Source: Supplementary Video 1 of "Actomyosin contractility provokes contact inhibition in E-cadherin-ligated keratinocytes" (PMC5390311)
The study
The authors use cultured human HaCaT keratinocytes to ask whether actomyosin activity and E-cadherin-based cell-cell contact affect cell proliferation in crowded (confluent) cultures. One approach is to compare cells given the myosin II inhibitor blebbistatin with cells given only the solvent, DMSO.

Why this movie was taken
It is the DMSO (solvent control) movie, paired with a separate blebbistatin movie. Cells were seeded at confluent density (10 × 10^4 cells/cm2) on collagen-coated dishes, cultured for 40 h, pre-treated with DMSO for 6 h, then filmed with DMSO still present. Single panel, phase contrast, 20x air objective, far-red illumination, 37 °C; no fluorescent marker, so grey levels reflect optical phase differences only. One frame every 5 min for 35 h (421 frames; played at 25 frames per second). No clock or scale bar is visible in the frames supplied.

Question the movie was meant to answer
In a confluent layer given solvent only, do cells divide during filming, how often, and how does each division proceed?

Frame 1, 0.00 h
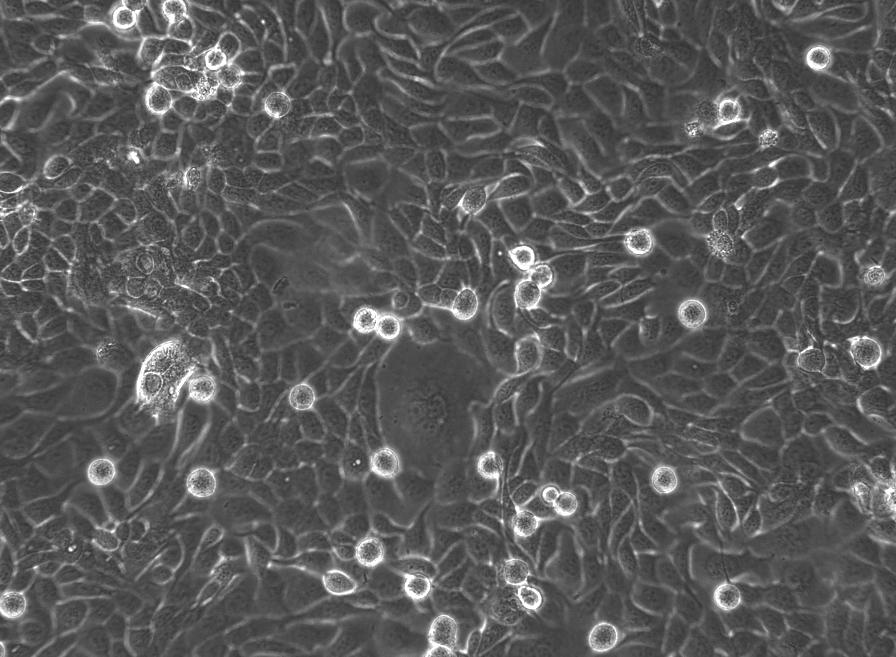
The HaCaT keratinocytes form a confluent sheet on collagen, anchored below through integrins and to their neighbours through E-cadherin junctions coupled to actin and myosin II. In epithelia generally, this actomyosin sets junctional tension and cell shape, stiffens the cortex as a cell rounds for mitosis, and drives the cleavage furrow. Crowding usually slows cell-cycle entry, and the study asks how contractility and adhesion feed into that control. With solvent alone, myosin II should be working normally, so this movie gives the baseline for division.

The layer is already closed but unevenly packed. Small polygonal cells crowd some regions, elongated cells align in others, and a very large, thin cell with a granular central area, probably its nuclear region, spreads among much smaller neighbours; it may be polyploid or multinucleate. Closed contacts have therefore not imposed one uniform cell size.

Dozens of rounded, phase-bright cells stand above the sheet. Some are probably mitotic, and the touching pairs could be new daughters, but loosely attached, extruded or dying cells also look bright and round; a few are granular and irregular, which suggests death. One frame cannot separate these: a dividing cell should round, cleave and respread as two daughters, whereas a dead or detached one should not.

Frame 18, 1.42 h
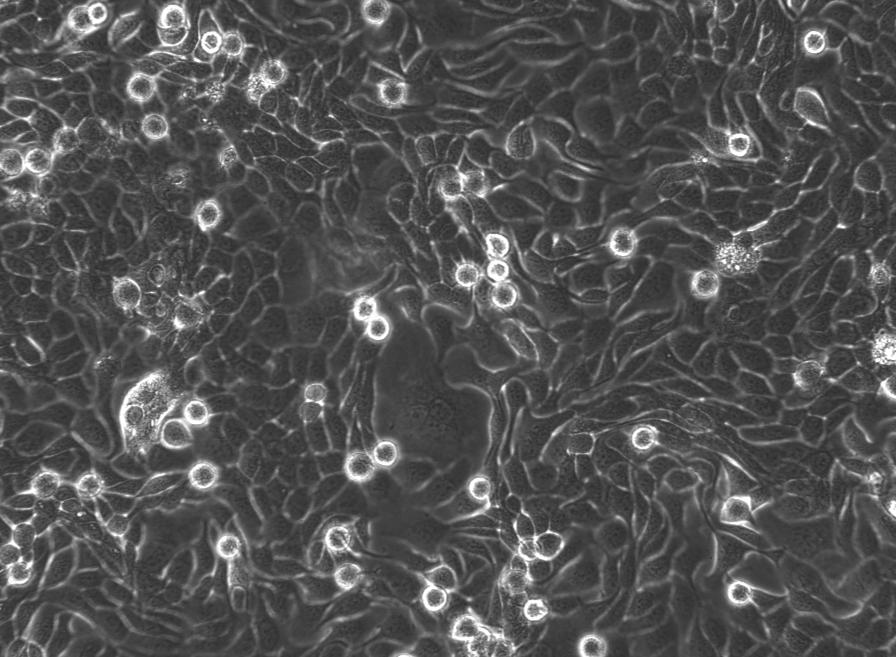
Solvent-treated keratinocytes are still dividing despite confluence. Left of the broad flat cell, a cell already round at the start elongates at 1.08 h and is two touching daughters by 1.17 h, which are flattening by 1.42 h. Cleavage within 5–10 min fits a working myosin II ring, and the flattening probably reflects cortical relaxation and renewed integrin adhesion. Below the flat cell, a touching pair present from the start spreads into the sheet within about 30 min, as new daughters should.

Rounding alone can mislead. High above the flat cell, a pear-shaped cell rounds within about 15 min, and a flat neighbour then lifts and rounds against it between 0.75 and 1.00 h. The touching bodies that result are two separate cells, not daughters. A cell left of the flat cell's lower edge rounds near 0.5 h and stays single. Other round cells, including the bright pair at the flat cell's upper left, neither cleave nor spread and may be loosely attached. A granular cell grows broader and more speckled, possibly dying.

The sheet also remains fluid: a neighbour's broad lobe indents the flat cell's margin, suggesting cells still compete for substrate.

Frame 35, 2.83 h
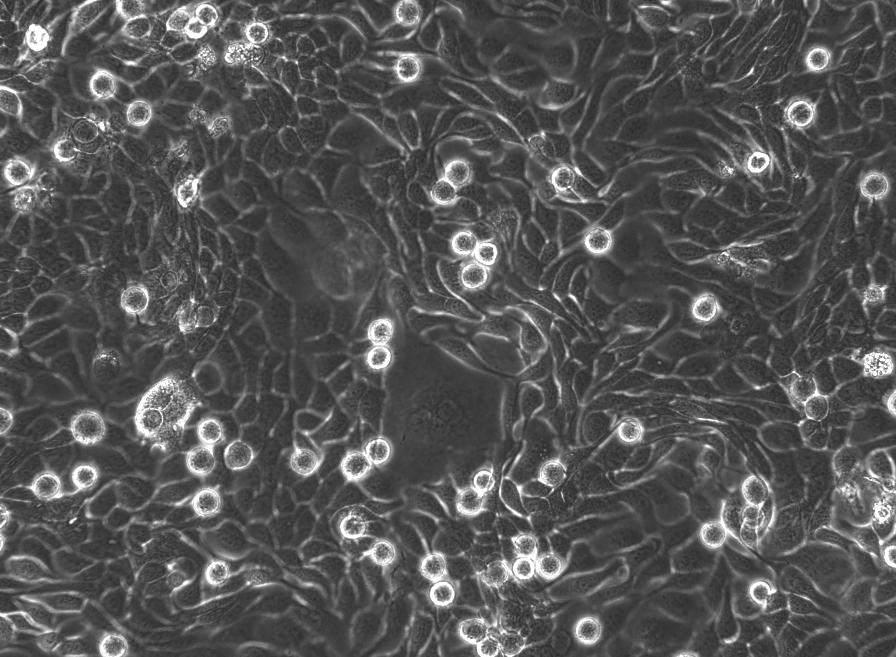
Keratinocytes keep entering and leaving the rounded state inside the crowded sheet. Left of the broad flat cell, the daughters that separated near 1.17 h have flattened by 2.17 h into two polygonal neighbours sharing a border, so they take up to an hour to rebuild substrate and cell contacts. A cell just below them then rounds between about 2.17 and 2.58 h, and another farther left follows by 2.83 h. Two others, rounded since about 1.67 and 1.92 h, remain uncleaved. All four are mitotic candidates, not yet divisions.

Some other round cells are dying. One of the four clustered above the flat cell turns granular by 2.17 h and breaks up by 2.58 h, as in apoptosis or lysis, and the speckled cell suspected earlier collapses into a streak of debris. The persistent bright pair only reorients.

The flat cell loses its narrow upper extension as elongated neighbours line its top edge, so territory is still being renegotiated, probably through crawling and junctional tension.

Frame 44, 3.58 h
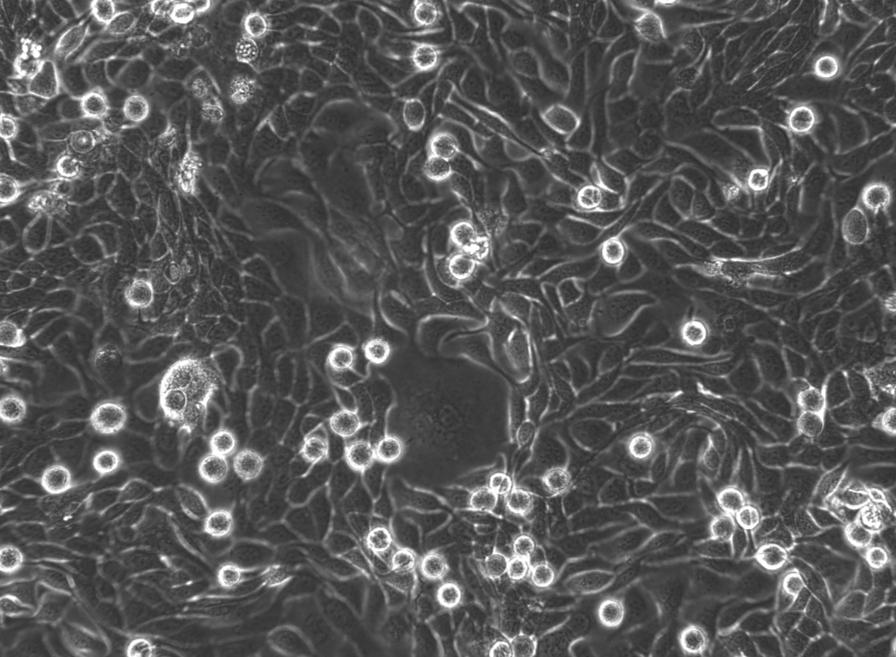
More solvent-treated keratinocytes are entering the rounded state, and this interval catches the slow phase of that entry. Beside the lower left of the broad flat cell, one angular cell withdraws to a spindle by 3.17 h, thickens to a lens by 3.33 h and is nearly round by 3.58 h. This fits mitotic rounding, in which cells generally loosen integrin adhesions while cortical actomyosin and osmotic pressure raise them above crowded neighbours. Three cells elsewhere in the upper half have become smooth ovals by 3.58 h, probably at an earlier stage. Farther left, a large round cell becomes oval after 3.33 h, possibly anaphase elongation. I see no clear cleavage among the cells I can follow.

Death also continues: another member of the cluster above the flat cell turns granular by 3.33 h and then breaks up. The touching pair at the flat cell's upper left separates without flattening, which argues for loosely attached cells rather than respreading daughters.

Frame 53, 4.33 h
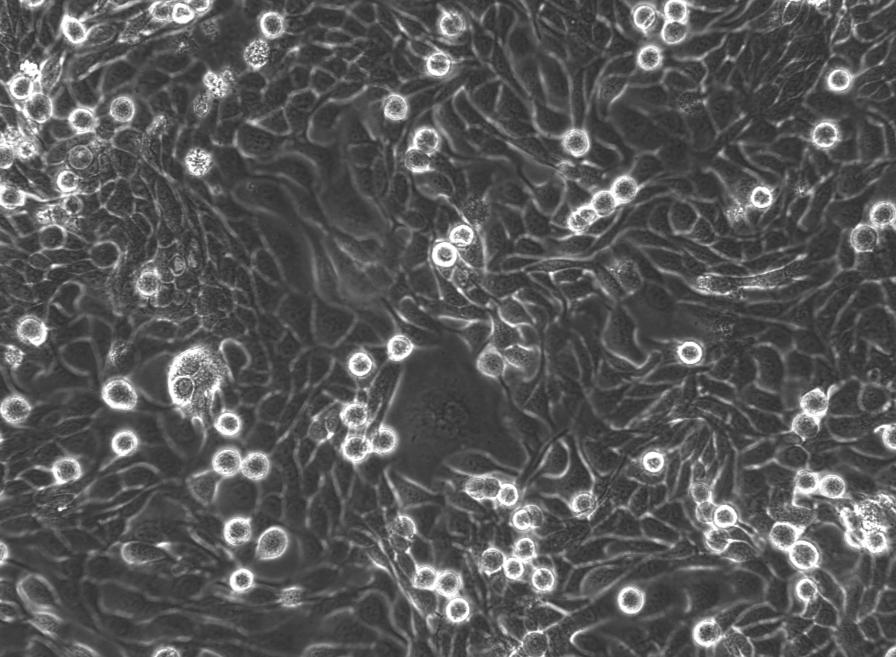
At least five keratinocytes now complete the sequence from round cell to cleavage, so division is scattered and frequent in this crowded sheet. The cell just left of the cluster beside the broad flat cell distorts at 3.67 h, becomes two lobed, irregular daughters by 3.83 h and is flattening by 4.00 h. Another, below the flat cell's lower left, is rough by 3.83 h and forms an adjoining pair by 4.00 h. In the upper half, one sphere splits at about 3.67–3.75 h beside two neighbours that are only rounding up. Just below the flat cell, one cell elongates by 3.92 h and is two by 4.00 h, and its neighbour splits by 4.08 h. The brief roughness, followed by smooth daughters rather than debris, probably reflects polar blebbing, which in other dividing cells relieves cortical pressure as the actomyosin ring constricts.

The upper ovals become round and bright, supporting mitotic entry. A low cell left of centre near the bottom bulges into a teardrop between about 4.08 and 4.33 h. The larger oval cell farther left remains undivided, so my anaphase suggestion now looks unlikely.

Death continues too: a round cell right of centre turns granular around 4.00 h and fades into speckled remains by 4.33 h.

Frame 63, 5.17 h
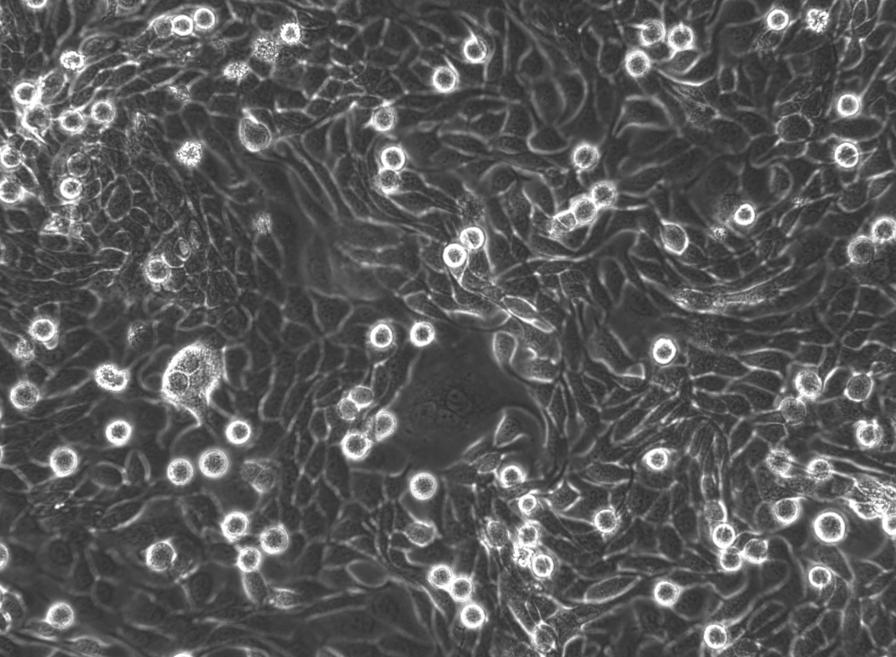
Crowded solvent-treated keratinocytes complete two more divisions while others leave the sheet to round. Of two touching round cells below the large granular cell on the left, only one elongates, at 4.58 h. It is two bodies by 4.67 h, and its daughters are largely flattened by 5.17 h, so cleavage is much quicker than the preceding rounded phase. The upper cell of the cluster beside the broad flat cell splits between 4.92 and 5.00 h, with rough daughters that are smooth by 5.17 h.

The persistently oval cell farther left becomes lobed at 4.75 h and elongated by 4.92 h. This revives late division, perhaps after a slow metaphase, but its rough outline leaves death possible.

A triangular cell under the dividing pair rounds by 4.50 h, and the low teardrop completes rounding. New ovals appear in the upper half near 5.00–5.17 h, so mitotic entry looks scattered rather than synchronized.

Neighbours push a curved lobe, then a wedge, into the flat cell's lower right, probably by protrusion and junctional pulling.

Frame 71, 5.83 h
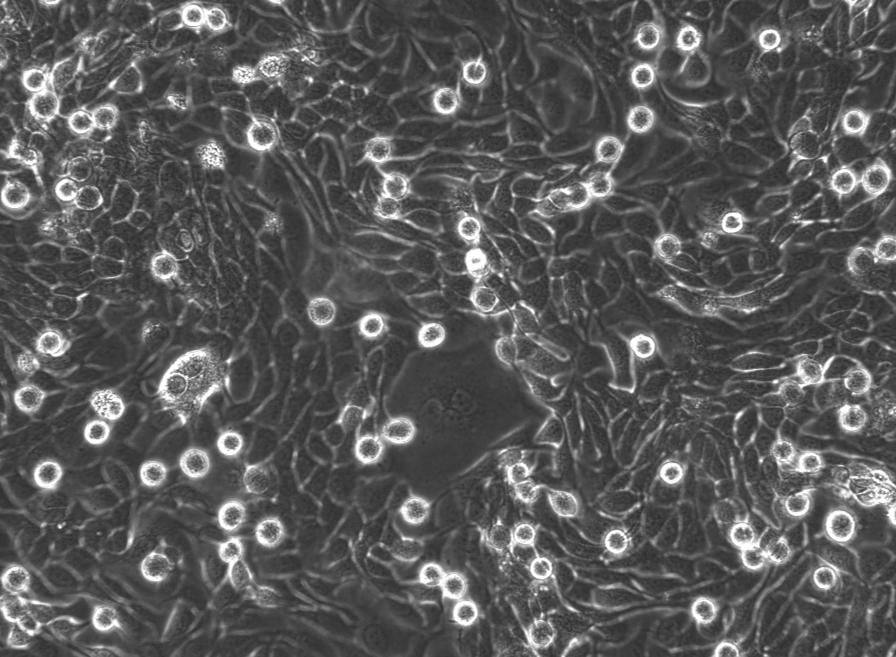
Mitotic entry outpaces visible division in this interval, since several keratinocytes round up but I can follow no clear new cleavage. Above the chain of round cells in the upper half, a broad polygonal cell withdraws its margins and becomes a sphere between 5.25 and 5.42 h. Up and left of the flat cell, another goes from triangular at 5.58 h to round by 5.75 h, while the cell under the persistent bright pair rounds more gradually. Two of the upper ovals also complete rounding. The fast cases probably reflect rapid adhesion loss with cortical tightening and swelling.

The split upper pair beside the flat cell loses its bright, round form and flattens, supporting its earlier reading as division. The lobed oval cell farther left instead becomes coarsely granular by 5.83 h, so death now seems likelier than my suggested late division.

The wedge intruding on the flat cell disappears by about 5.42 h, leaving a smoother margin, so that neighbour's gain was reversible.

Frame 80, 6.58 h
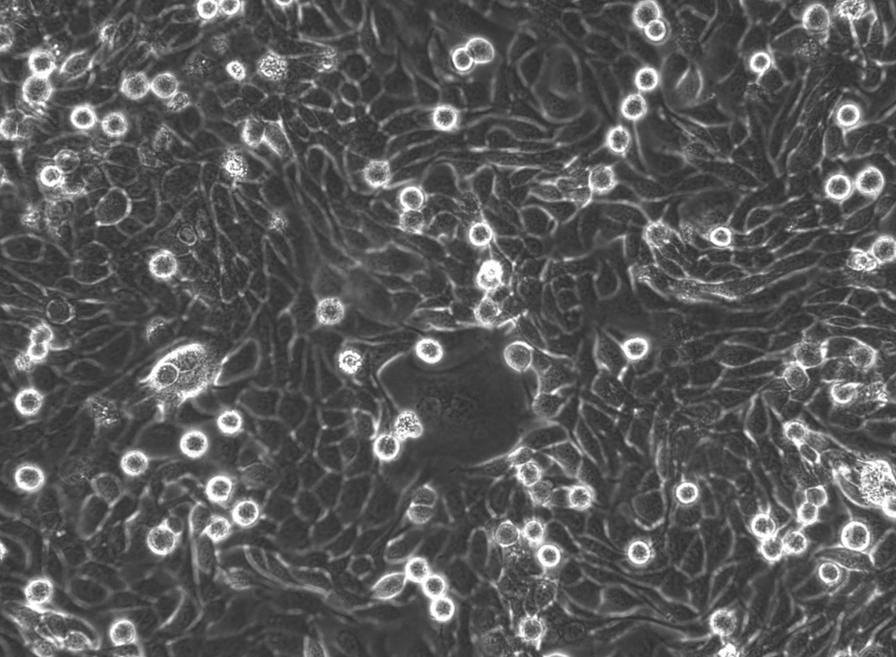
Two keratinocytes complete division here, and their similar timing strengthens the picture of quick cleavage after a longer rounded phase. Just below the flat cell's lower left, a cell still round at 6.08 h becomes a pair by 6.17 h, and by 6.58 h its daughters lie low, sharing a straight border, probably the start of renewed E-cadherin contact. Far up and left, another elongates at 6.17 h; its daughters look very rough at 6.25–6.33 h, then flatten by 6.50 h, again suggesting transient blebbing before respreading. Near the top, an unequal touching pair at 6.58 h is not a third cleavage: a flat cell next to an existing sphere lifts from 6.42 h and rounds against it.

Death is at least as evident. The lobed oval cell and its neighbour fade into speckled debris, settling that case against late division. Two round cells beside the flat cell also turn granular by 6.50 h, without producing daughters.

The flat cell's pointed right corner withdraws after 6.33 h, probably through local adhesion loss and contraction, as a neighbour at its upper right rounds up.

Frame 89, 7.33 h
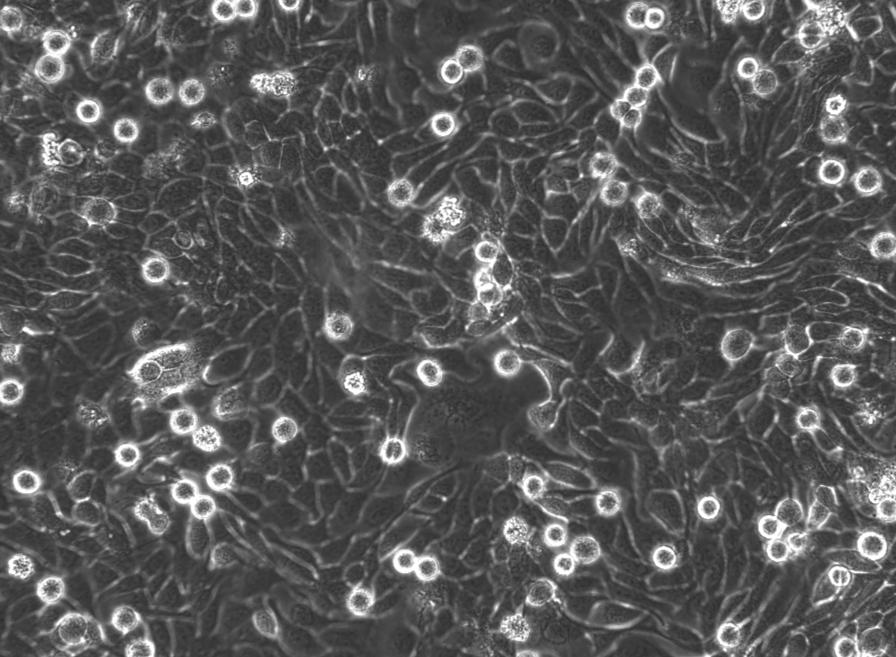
Division and death continue side by side. The lowest cell in the upper chain becomes irregular by 6.67–6.83 h and forms two touching daughters by 7.00 h, still rounded at 7.33 h. Left of the broad flat cell and below it, a large cell stays round through 7.17 h, then becomes a rough dumbbell by 7.33 h, probably late cleavage with cortical blebbing. The pair below the flat cell, divided by 6.17 h, blends into the sheet by about 7.00 h, supporting renewed substrate and junctional adhesion.

Entry is again fast: a lens-shaped cell beside the bottom chain and an oval left of the flat cell each become spheres in roughly 15–20 min.

Two round cells in the left group turn granular at 6.67 and 6.83 h, and the pair above the flat cell disintegrates. The flat cell's neighbour completes rounding at its upper right; the margin bows outward, perhaps because rounding freed substrate.

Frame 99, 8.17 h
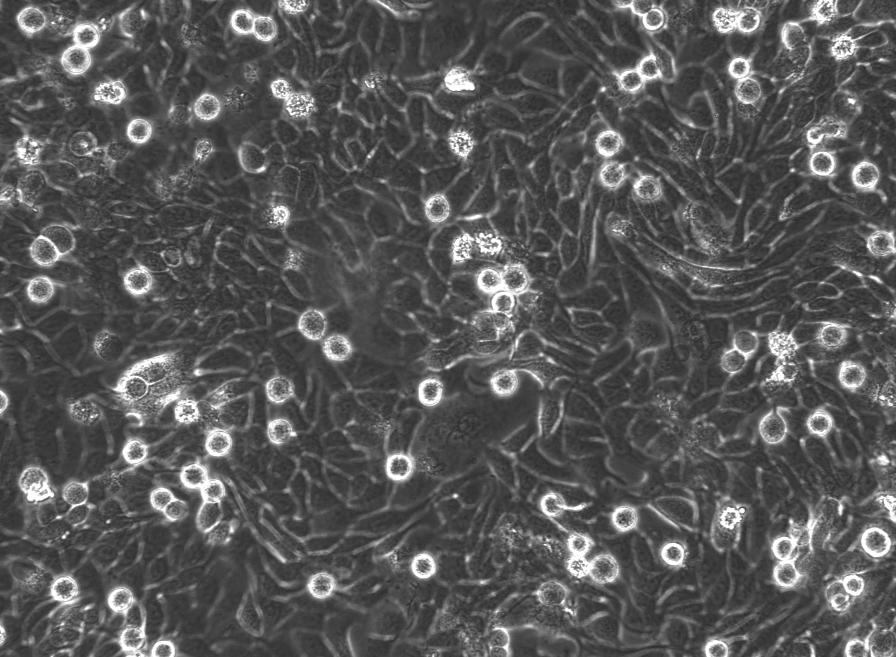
Crowded solvent-treated keratinocytes complete mitosis alongside frequent death. Far up and left, one of two adjacent spheres becomes a rough dumbbell at 7.50 h, and its smooth daughters are flattening by 7.83 h while its neighbour stays round. A large round cell well to the right of the broad flat cell becomes two smaller touching daughters between about 7.92 and 8.17 h. The two daughters in the upper chain leave it by about 7.92 h, probably by respreading. A rounded pair now stands where the dumbbell was, supporting its reading as division.

Up and left of the flat cell, a flat cell becomes a teardrop by 7.92 h and a sphere by 8.17 h beside an already round cell; another begins bulging farther up and left after 8.00 h. The neighbour at the flat cell's top stays round and undivided.

Several smooth round cells turn granular instead, including a touching pair near the top, the cell below it, and one member of the low central pair, which fades by about 8.00 h while its partner stays smooth. This suggests individual loss of viability, probably apoptosis, though phase contrast cannot identify the pathway.

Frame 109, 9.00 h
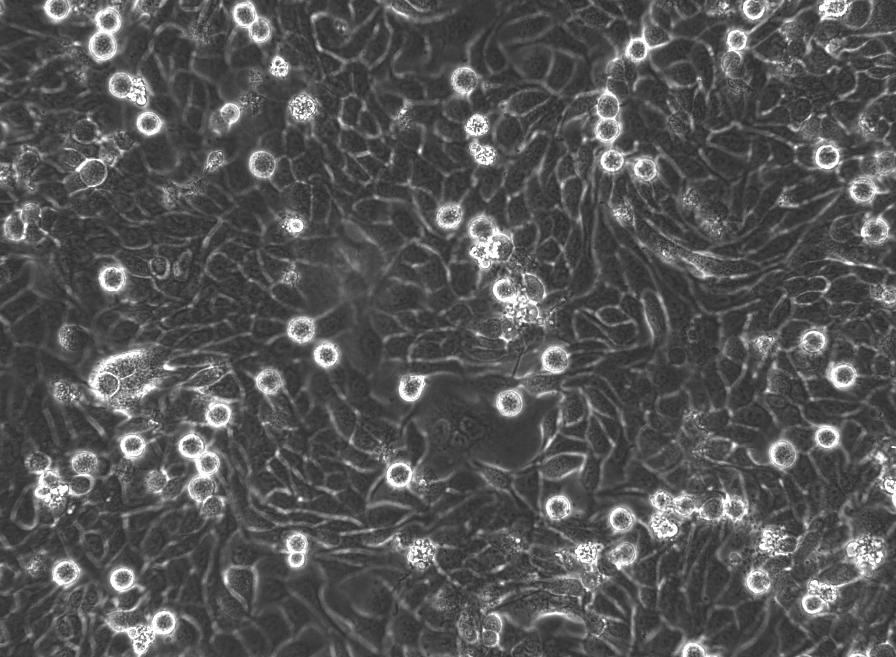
At least five solvent-treated keratinocytes divide here, and their daughters leave the rounded state at different speeds. Left of the broad flat cell, the lower of two stacked round cells elongates by 8.33 h and becomes a rough dumbbell by 8.42 h. Its daughters flatten by 8.58 h and are hard to tell from the sheet by 8.75 h, while the upper cell stays round. Farther down, a sphere elongates by 8.58 h and cleaves by 8.67 h, but its daughters remain round and touching at 9.00 h. The lowest sphere of the upper chain, one at the far upper right and one at the upper left also pass through rough, two-lobed stages at about 8.17–8.33, 8.17–8.25 and 8.75 h and leave smoother pairs. Cleavage is thus uniformly quick, whereas respreading probably depends on local space and the recovery of substrate adhesion.

The teardrop-shaped cell up and left of the flat cell completes rounding, extending mitotic entry.

Below the flat cell, a smooth sphere turns granular between 8.58 and 8.75 h without elongating or cleaving, which suggests death. A granular cell beside the large granular one fades by 8.58 h.

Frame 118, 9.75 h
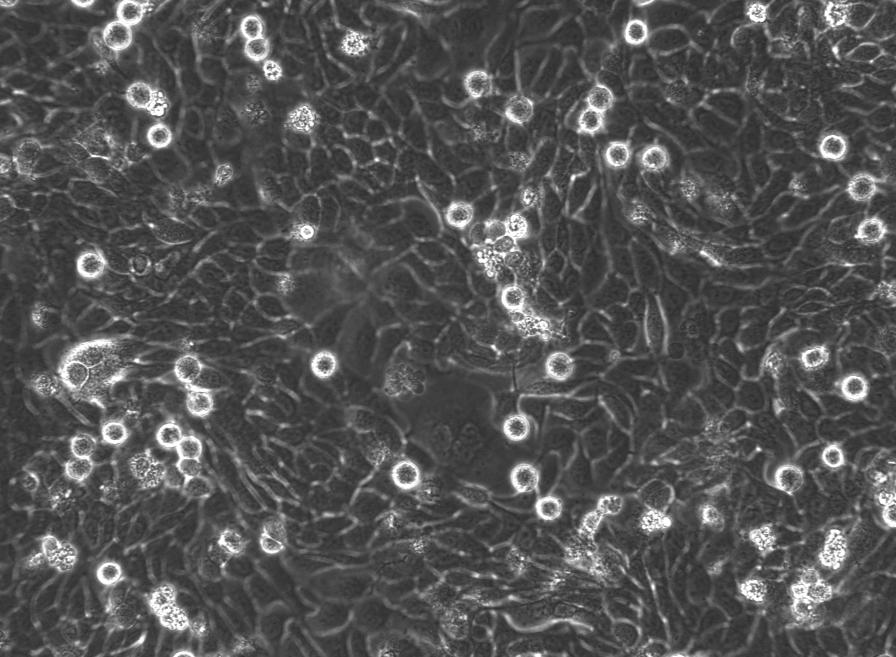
Crowded solvent-treated keratinocytes divide in quick succession here. Left of the broad flat cell, two separate round cells become rough dumbbells by 9.17 h and smoother touching pairs by 9.25 h; their daughters are largely back in the sheet by 9.67 h. A third cell, farther up and left, elongates at 9.17 h and is two rough bodies at 9.25 h. The roughness vanishing within about 10 min as two bodies emerge again fits transient polar blebbing during ring constriction, followed by renewed adhesion.

Entry continues: at the flat cell's lower right, a lens-shaped neighbour becomes a sphere between 9.17 and 9.33 h, and an oval beside the large granular cell rounds more slowly, by about 9.67 h. Two spheres stand near the flat cell's upper right. The one just beyond the corner rounded only at about 8.75 h. The other has been round since about 6.6 h, now presses into the flat cell's right side and still has not divided, so it may be delayed in mitosis or poorly attached.

Elsewhere, a smooth lower-left sphere turns granular by 9.33 h and fragments by 9.50 h, probably dying. The pointed cell at the flat cell's upper left becomes a dim, speckled body without visible daughters, which also suggests death.

